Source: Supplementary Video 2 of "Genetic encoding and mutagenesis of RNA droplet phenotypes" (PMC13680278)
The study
A cell-free system with no living cells. T7 RNA polymerase transcribes a DNA template into RNA that folds into four-armed "nanostars". Kissing loops at the arm ends let nanostars stick together into droplets. The authors ask whether changing the DNA template changes the droplets.

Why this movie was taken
It shows the mutated (Mut) condition; Supplementary Video 1 is the unmutated wild-type (WT) counterpart. The Mut template is a pool of DNA made by PCR amplification of the WT template, whose self-complementary sequences can act as primers. Red is malachite green dye bound to an aptamer in the nanostar RNA, so it reports RNA; the DNA is not labelled here. Single-panel confocal time series at 37 °C in a sealed chamber, one frame every 20 min. The printed clock (h:m:s) runs from 00:40:00 to 65:40:00, although the legend says up to 63 h; times are counted from the start of transcription. Scale bar 100 µm.

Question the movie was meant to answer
How do the number, size, shape, internal appearance and position of droplets made from the mutated template change over time, if at all?

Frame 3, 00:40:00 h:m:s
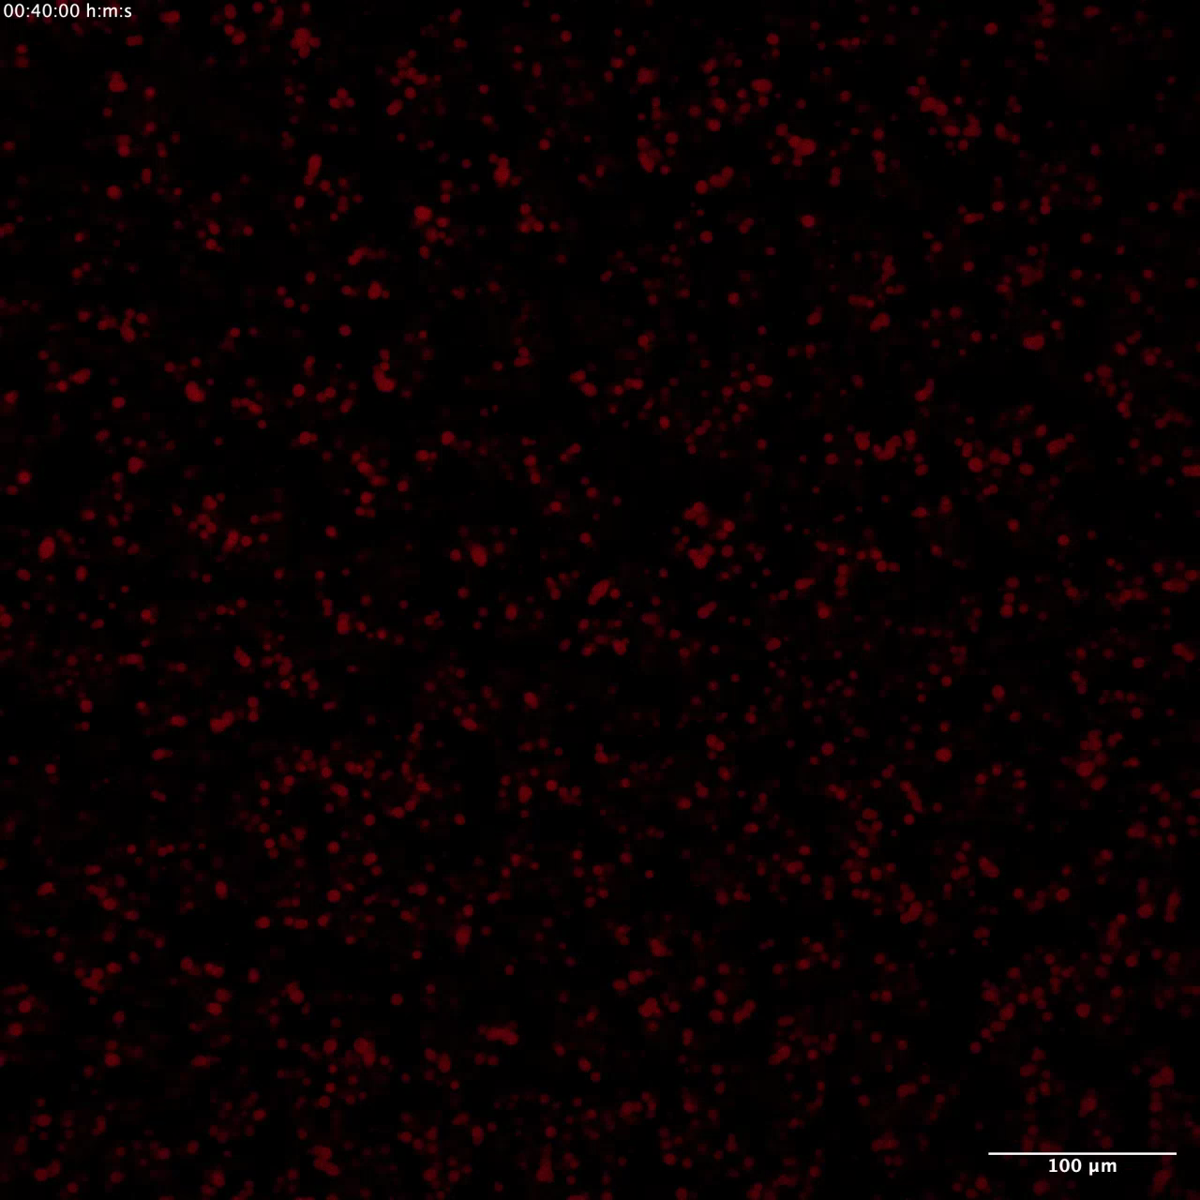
No cells are at work here: T7 RNA polymerase reads a DNA template and releases RNA that folds into four-armed nanostars. Kissing loops, short unpaired loops at the arm tips, base-pair with loops on other nanostars, so each molecule can hold several neighbours. Above a threshold concentration this network separates from solution as an RNA-rich phase. Because these bonds can break and re-form, such droplets can in principle flow and fuse, while continued transcription feeds them more RNA. Here the template is a PCR-derived pool in which self-complementary stretches may have acted as primers, so its products could differ in length or sequence. The experiment asks whether such altered templates change how droplets grow, merge and organise internally.

By 40 minutes, transcription has already made enough RNA to condense: malachite green, bound to its aptamer, marks a great many droplets, mostly a few micrometres wide, against dark surroundings. Nucleation has evidently occurred throughout the chamber. Many droplets are round, but others touch in pairs, chains and small clusters, which suggests collision and either fusion in progress or sticking without full fusion; one frame cannot separate these. The dim signal probably reflects early RNA accumulation, and the faintest droplets may lie out of focus. No internal structure is resolved, and the unlabelled DNA's location is unknown.

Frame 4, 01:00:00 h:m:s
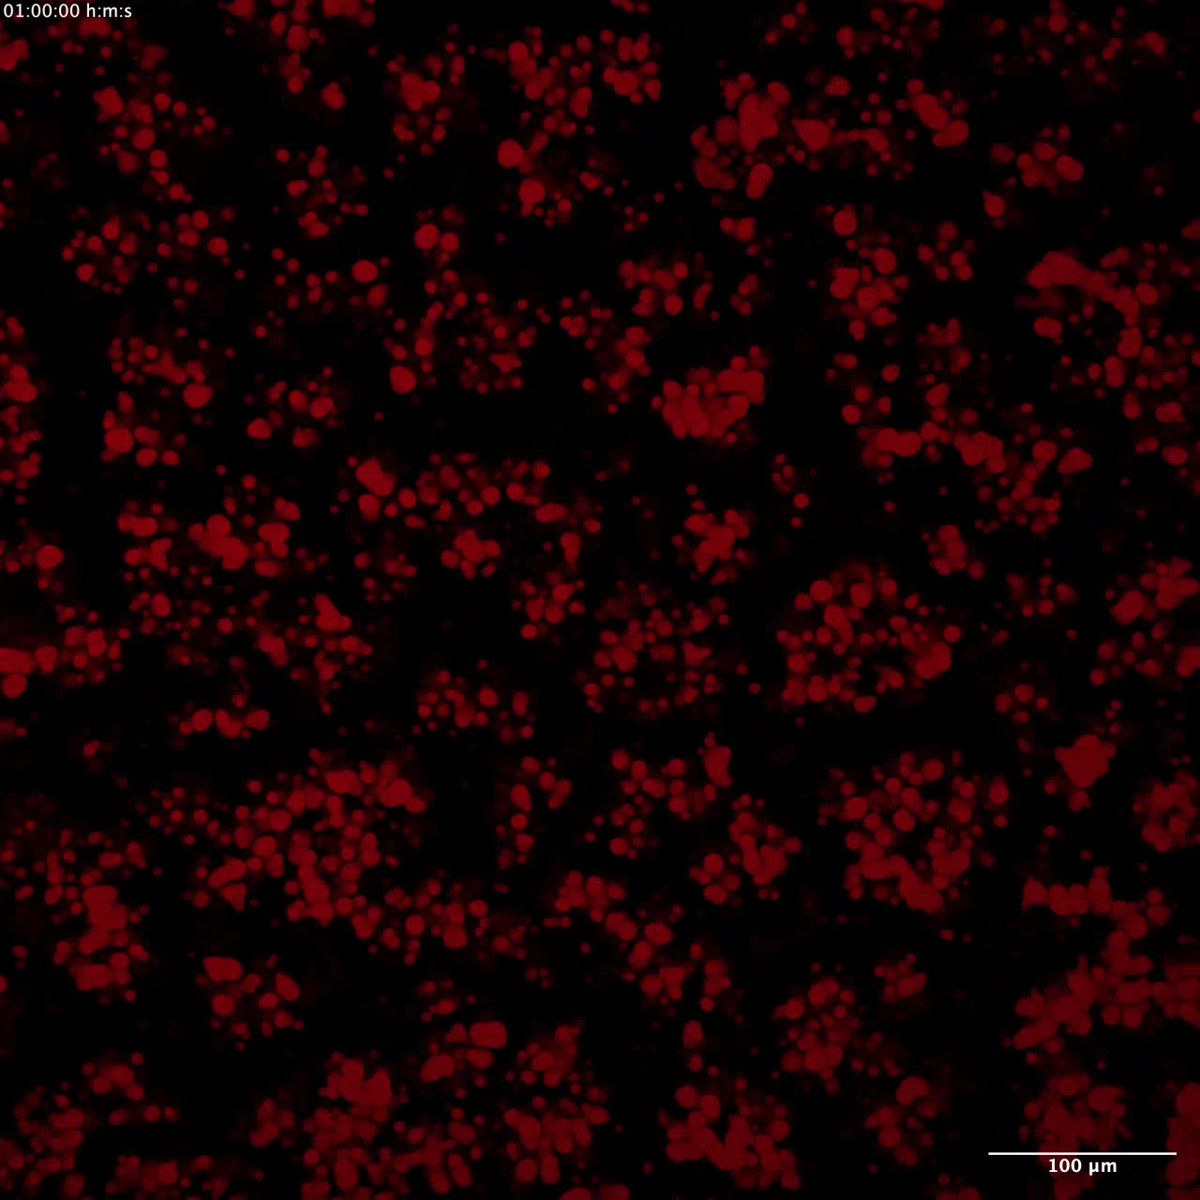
Transcription keeps supplying nanostars, and the RNA phase is both growing and gathering. In 20 minutes, many droplets go from about 5–7 µm to 10 µm or more, and the malachite green signal rises clearly. Growth probably combines uptake of new RNA with coalescence. Settling into the focal plane could add to the apparent gain.

The droplets, fairly evenly scattered before, now crowd into islands separated by nearly empty lanes, some of them loose rings. Growth in place would not clear those lanes, so droplets have probably moved together, by settling, slow flow or sticky collisions; a 20-minute step hides their paths.

Within islands, lobed and elongated bodies tens of micrometres long suggest that droplets are merging but have not yet rounded up. That fits a viscous liquid whose kissing loops must break and re-form before it can relax, though some contacts may be adhesion alone. Many small round droplets persist beside them, and interiors look uniform at this resolution.

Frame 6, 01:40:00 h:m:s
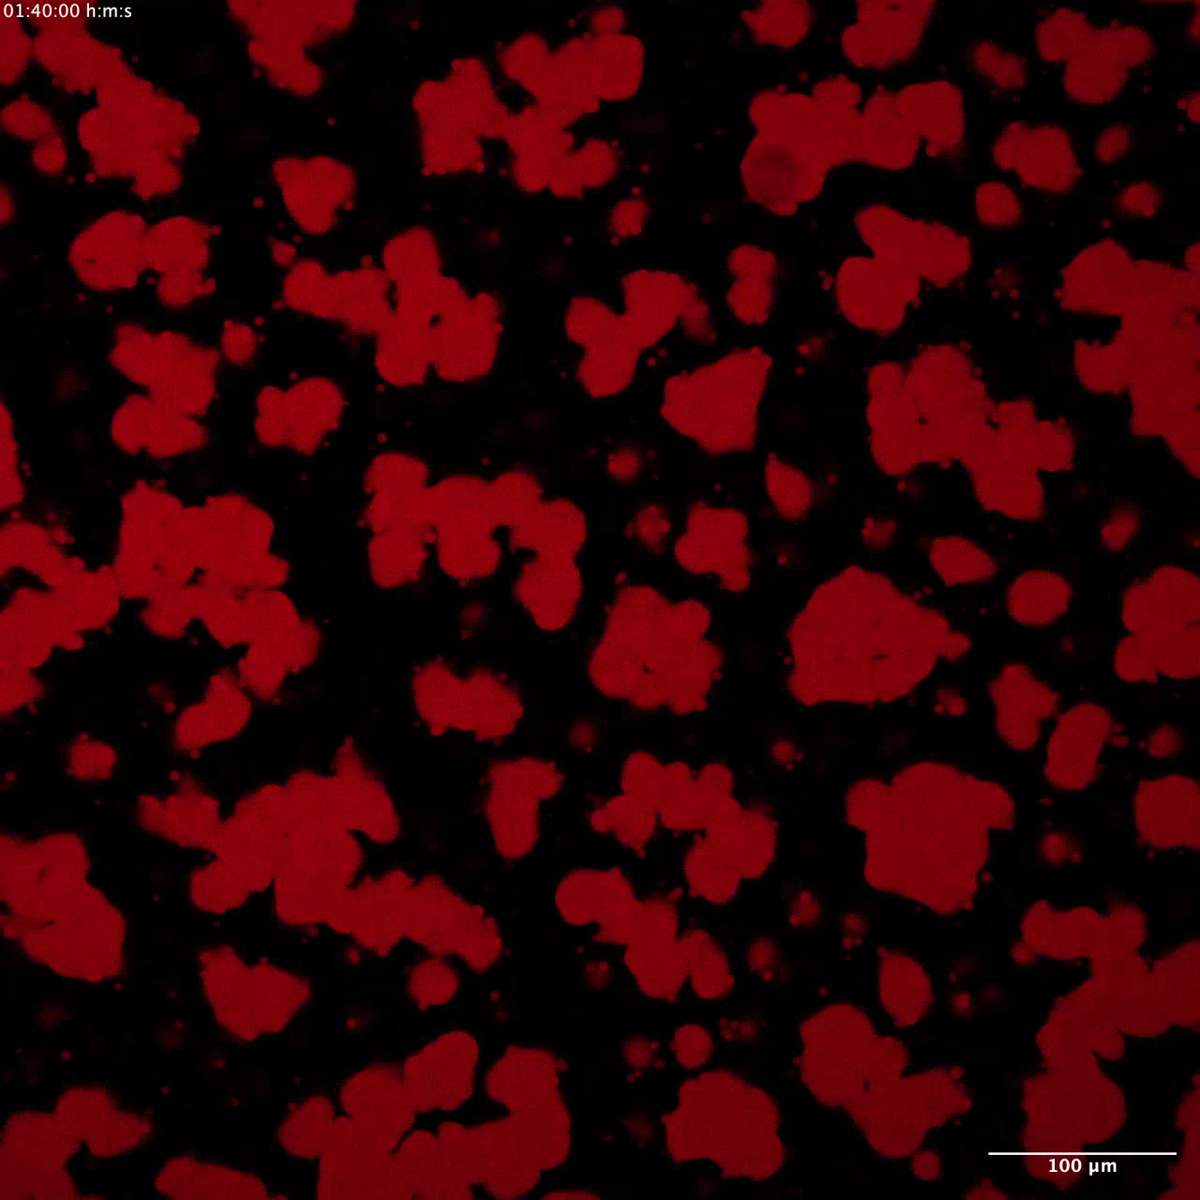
The RNA phase coarsens by coalescence: the droplets in each island fuse into one continuous, lobed body, often 50–100 µm or more across. The islands keep their places, so fusion is mostly between neighbours that had already gathered. This weakens my earlier suggestion that contacts might be adhesion alone; most have become true fusions. By 01:20 the bodies are still knobbly and perforated. By 01:40 most internal seams are gone, leaving small dark pores and slits that are probably trapped RNA-poor solution.

Surface tension seems to erase fine features first, because small curves relax faster than large ones. Droplet-scale bumps smooth within tens of minutes, while whole bodies stay branched, as expected of a viscous liquid. Brighter malachite green and wider RNA coverage suggest continued transcription, though settling may contribute. Small satellite droplets remain between bodies. One lobe holds a dimmer round patch, perhaps RNA-poor or partly out of plane.

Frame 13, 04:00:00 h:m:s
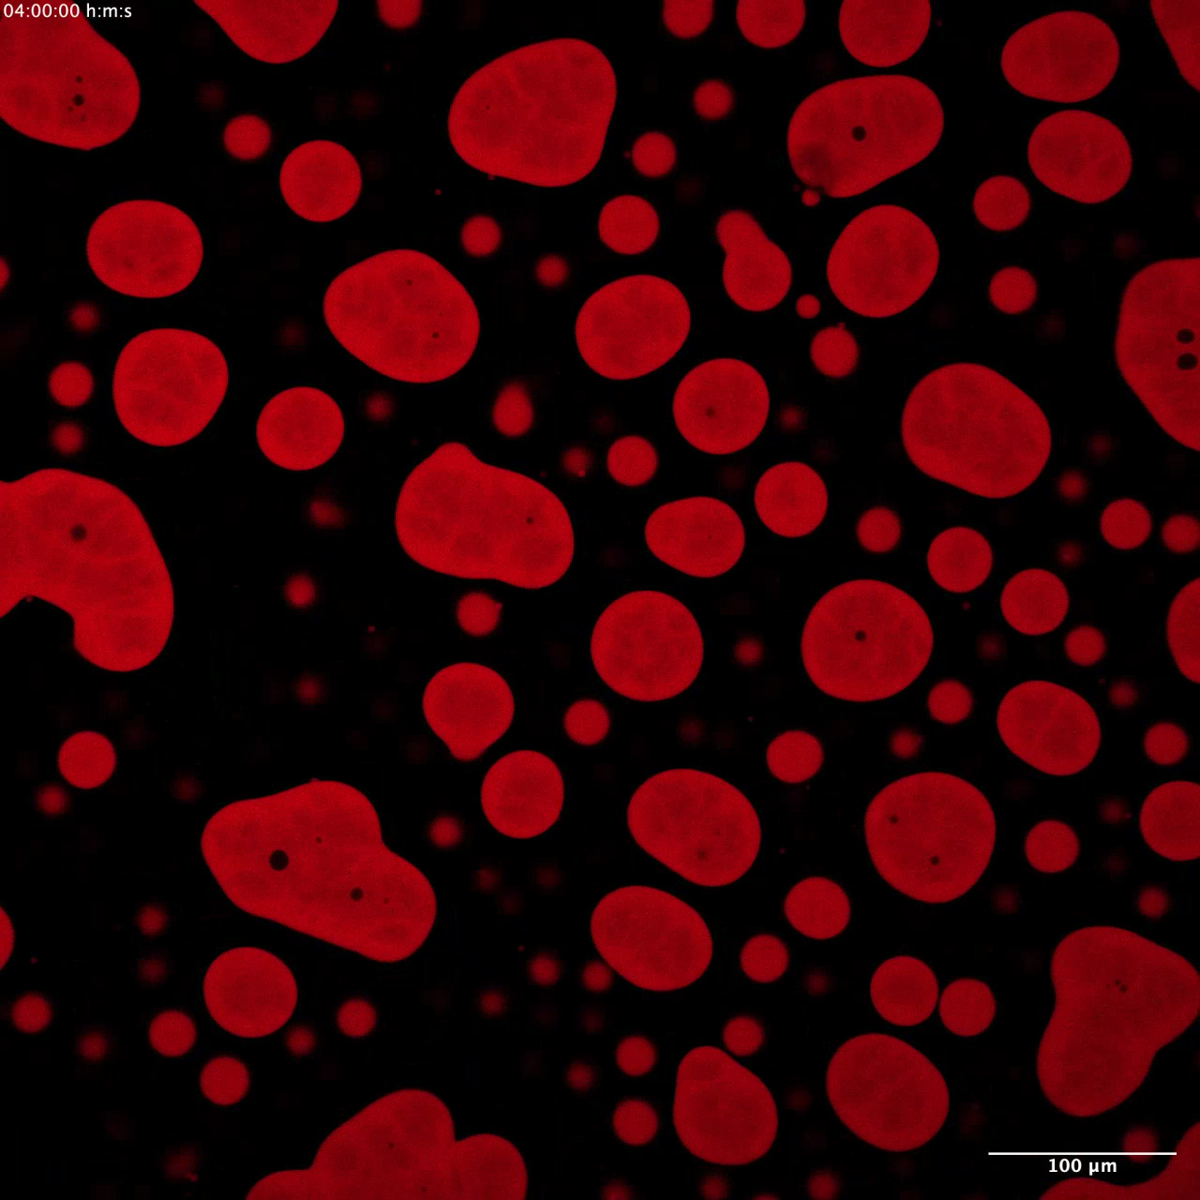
The RNA bodies now relax under surface tension, which confirms that this mutated-template material flows. Branched islands pull in their arms within about an hour, and most become smooth ovals or near-circles by 04:00. The widest are still lobed, as expected when relaxation time rises with size. Their smaller footprint need not mean lost RNA, since flattened bodies may thicken as they round up. Tiny satellites largely disappear, probably by fusion, and one small droplet is now merging with a neighbour.

Inside, most early slits close, but round dark vacuoles appear from about 02:40, and several enlarge. They probably hold RNA-poor solution; swelling, merging of smaller voids or movement into focus could each explain their growth.

By 03:20 the interiors are no longer uniform: brighter malachite green seams outline dimmer patches. These may reflect uneven RNA density, composition or dye binding. Stronger signal overall suggests transcription continues. The dim patch seen at 01:40 persists in its rounding body, so it is not a passing fluctuation.

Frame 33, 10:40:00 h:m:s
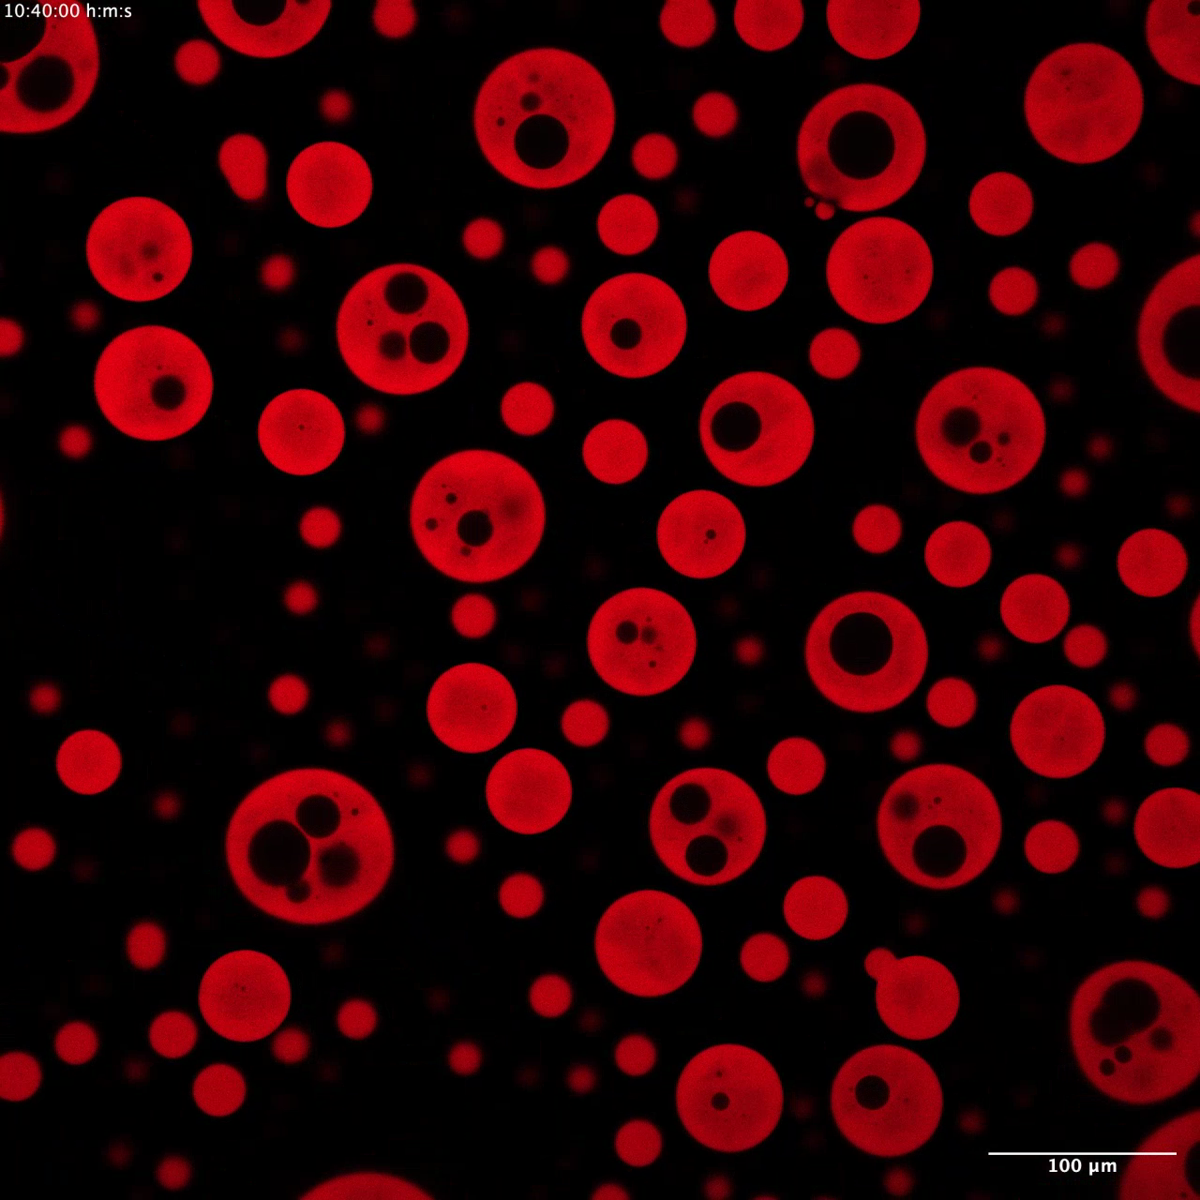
The RNA phase finishes relaxing as a liquid while a second process hollows it out. Nearly every body is round by about 08:20, the widest last. Fusion is now occasional: two large neighbours join and round up within roughly three hours, another pair within about two, and most other droplets hardly move.

Vacuoles grow steadily in droplets that stay in place, so a focus shift cannot be the main cause. One central void widens from about 6 to 35 µm while its droplet's outline barely changes, so RNA must be displaced, perhaps vertically, or packed more densely. Large droplets hold one or several voids; most small ones hold none. Perhaps RNA-poor solution expelled from the tightening network drains from small droplets but collects in large ones; osmotic swelling by trapped solutes is an alternative. A bilobed void suggests some merge.

The seams largely fade, so they were probably transient unevenness rather than stable compartments. Malachite green signal brightens further in many droplets, consistent with more or denser RNA.

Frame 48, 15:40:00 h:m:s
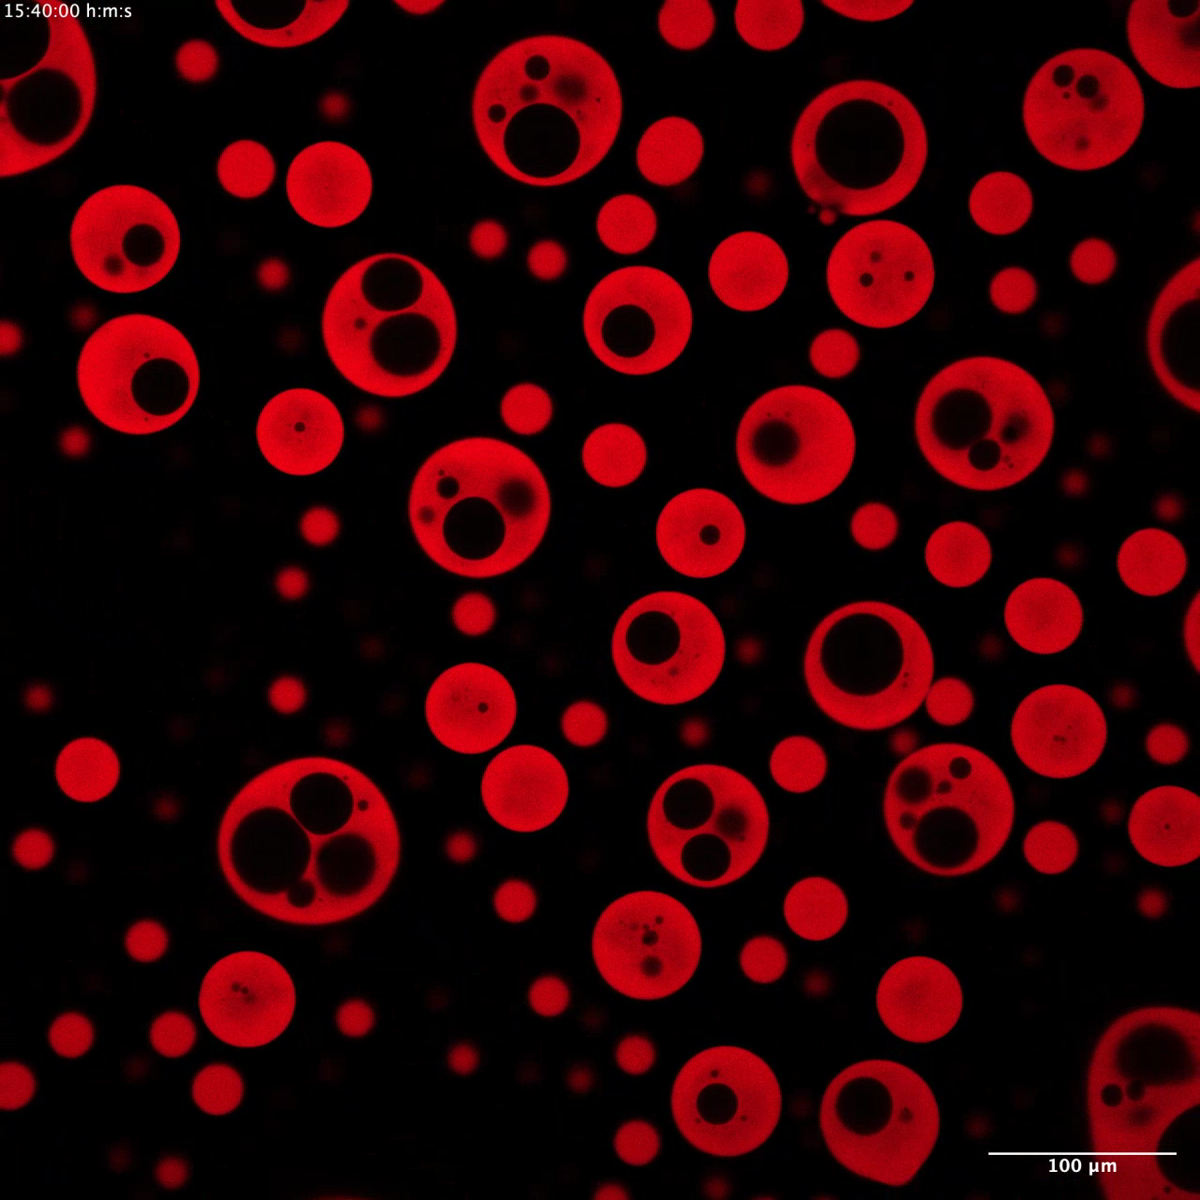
The vacuoles are now inflating their host droplets, and some hollow droplets have begun to travel. One void widens from about 34 to 44 µm while the droplet around it goes from roughly 65 to 69 µm and its RNA rim thins. Void-free droplets that did not fuse hardly change size, so new RNA is a poor explanation. Solution entering from outside fits better, perhaps drawn by trapped solutes, which favours the osmotic alternative over simple expulsion from a tightening network; a single optical plane cannot prove a volume gain.

Two single-void droplets drift roughly 20 and 10 µm, each with its void at the rear, while most solid droplets shift only about 1 µm. The motion therefore belongs to individual droplets rather than to bulk flow, and its direction seems tied to where the void sits.

Voids also coalesce: in two droplets, neighbouring voids join and become a single round one within about two hours. Others stay separated by thin RNA walls. New voids open in several large droplets that had few or none, while most small ones remain solid.

Fusion continues sparsely. One pair of smaller droplets touches by 13:20 and is nearly round by 15:40, so the RNA still flows.

